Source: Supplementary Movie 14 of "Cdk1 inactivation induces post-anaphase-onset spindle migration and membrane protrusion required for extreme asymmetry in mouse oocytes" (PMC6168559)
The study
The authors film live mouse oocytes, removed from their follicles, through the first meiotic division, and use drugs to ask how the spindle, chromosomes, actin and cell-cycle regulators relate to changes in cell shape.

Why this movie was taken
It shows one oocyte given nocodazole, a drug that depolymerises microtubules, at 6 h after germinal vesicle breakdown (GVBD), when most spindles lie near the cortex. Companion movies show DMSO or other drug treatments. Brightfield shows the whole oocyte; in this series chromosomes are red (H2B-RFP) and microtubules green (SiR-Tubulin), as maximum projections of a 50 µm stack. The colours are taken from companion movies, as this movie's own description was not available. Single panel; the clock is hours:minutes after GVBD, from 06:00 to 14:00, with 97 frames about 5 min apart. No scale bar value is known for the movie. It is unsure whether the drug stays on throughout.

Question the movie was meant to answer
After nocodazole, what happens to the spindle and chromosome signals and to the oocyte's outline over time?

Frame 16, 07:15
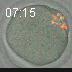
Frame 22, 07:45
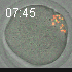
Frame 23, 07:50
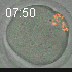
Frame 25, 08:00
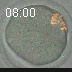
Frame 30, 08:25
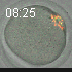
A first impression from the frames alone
Strong cortical pulsing is a limited episode, although chromatin stays at the cortex. Seen: clear notches recur from 07:05 to 09:15, relax by 09:50, and only weak concavity follows, yet chromosomes remain near the membrane. The chromosomes spread again along the cortex at 11:40-11:45 without strong notches, so chromosome spreading and pulsing can be uncoupled. Known: a companion DMSO oocyte extrudes its polar body before 08:00, within this window. Inference: chromatin proximity alone is not enough. The cortex may pass through a time-limited contractile state, perhaps from slow cyclin B1 loss despite the checkpoint, or may adapt to the cap. One oocyte cannot separate these.

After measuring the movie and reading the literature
Egg's bulge over loose chromosomes fades by itself
In one mouse egg cell whose spindle had been dissolved by a drug, the surface bulged and dented beside the chromosomes for about four hours and then smoothed out although the chromosomes stayed close by; the source paper already shows and describes this passing bulge.

The proposed cause, a time-limited contractile state, could not be tested: there is one nocodazole-only movie, no cortical or Cdk1 marker and no depth. The paper's own count is discouraging: 13 of 16 nocodazole oocytes never bulged.

What is seen is one oocyte without a spindle. Its chromosomes start as a compact group under the upper-right membrane, scatter along it, and the surface bulges and notches beside them. Measured concavity rises at about 07:05, peaks near 09:00, stays strong to about 09:55 and is gone after 11:20: 0 of 33 later frames exceed 0.5. The first reader's end of 09:15 is too early. 'Pulsing' is not secured: early flicker exceeds a control edge, but no rhythm appears at five-minute sampling.

The uncoupling holds in plane. Frames matched for chromatin distance and spread score 1.21 (19 frames) during the episode and -0.30 (12 frames) afterwards, and the direction survives four smoothing settings. Several measurements weaken it. Concavity does correlate with chromosome spread (0.38) and, after 07:00, with distance (-0.30); the near edge drifts from 2.2 to 2.9 px; an unrelated part of the outline turns concave late; and an interior dark line strengthens late. Rotation or a hidden fold remains possible.

The best explanation is ordinary: chromatin polarises nearby cortex, but without a spindle the protrusion recedes. Nocodazole-dispersed MII chromosomes keep a Cdc42 cap, and cap protrusion in activated eggs survives nocodazole and needs myosin II. That this cap acts here is inference. Slow cyclin B1 loss is weakly placed: it occurs at 100 nM nocodazole, less at 500 nM, and 10 uM was used; forced Cdk1 inactivation gave no protrusion in 21 of 21, although the example oocyte's chromatin lay farther from the cortex. Drug loss is unlikely, since a washed-out oocyte rebuilt its spindle within minutes.

The source paper already shows this. Figure 3c is this oocyte, arrowed at 06:20, 07:15 and 08:55 and unarrowed from 10:35; the legend says small transient protrusions receded in 3 of 16. The movie description repeats it. Supplementary Figure 8c shows protrusions receding after spindle collapse despite chromosomes inside them. Drug timing is contradictory, 2 h against 6 h, so clock time and drug time cannot be separated. What is left as new is a timing curve and an in-plane comparison in one cell.

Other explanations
1) Geometry: slow retreat, or z-shift/rotation of chromatin or bulge (about 20%). For: near distance drifts 2.2 to 2.9 px, correlation -0.30, late interior dark line, late shape change elsewhere. Against: in-plane matching leaves 1.21 versus -0.30. Z cannot be tested in this movie.
2) Cortical adaptation or softening with time (about 8%): compatible, no marker, untested.
3) Time-limited contractile state from slow cyclin B1/Cdk1 loss (about 7%). For: a cyclin B1 reporter falls gradually in 100 nM nocodazole. Against: 500 nM stabilises it further and 10 uM was used here; forced Cdk1 inactivation in nocodazole gave no protrusion in 21 of 21, though in Movie 16 chromatin was farther away (near edge 4.5-8.4 px in the first two hours, then 12-16), so not distance-matched; 13 of 16 nocodazole oocytes never bulged.
4) Segmentation, zona or focus artefact (about 5%): notches are visible by eye; the same tracing finds Movie 13's furrow (to -3.09) and no concavity on Movie 4's spindle side (0.07 to 0.28, although that side is less convex than the opposite side, 0.30 to 0.51). Movie 16's near-zero sector minimum shows a zero threshold alone is not specific.
5) Drug wearing off: unlikely; no spindle returns by 14:00, whereas washed-out Movie 17 rebuilds one within about 10 min.

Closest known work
Nearest: PMC6168559 (source, opened): same oocyte, same transient protrusion that recedes; left over is only a timing curve and an in-plane matched comparison in 1 oocyte. PMC3179692 (opened, passages): cortical cap protrusion survives nocodazole and is blocked by blebbistatin/ML-7; activated MII eggs, not meiosis I arrest. PMC3690527 (opened, passages): Ran-dependent Cdc42-GTP cap over nocodazole-dispersed MII chromosomes; no transient bulging in the passages read. PMC2938347 (opened, passages): demecolcine-induced protrusion around chromosomes in goat oocytes; MPF rise assembles, fall constricts. PMC7162913 (opened, passages): low-dose nocodazole in activated MII gives a protrusion holding all chromosomes, with a residual small spindle. PMC6416240 (opened, passages): cyclin B1 in nocodazole-arrested meiosis I, no cell shape. PMC8448345 (opened, passages): polarised cortex attracts DNA clusters in anaphase II. PMC9993042 (opened, passages): Plk1 and Cdc42 cap; no spindle-free bulging in the passages read.

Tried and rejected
Convex-hull depth: noisy at 72 px and contaminated by clock text at 95-160 degrees. Interior dark-line metric: rises late, confounded by shading near chromatin, cannot be dismissed. Chord height: 6.85 to about 6.2 px, weak. Periodicity: none. Lower control sectors unusable before 07:00 because of the 'Movie 14' label; 195-225 degrees drifts concave late. Absolute concavity depends on smoothing (matched pairs 2.97/0.78, 1.22/-0.31, 0.27/-0.82, -0.68/-1.27), only the difference is robust. Not possible here: z-position, cortical actin/myosin, cyclin B1, MG132 or Mps1 inhibition with nocodazole, second nocodazole oocyte.

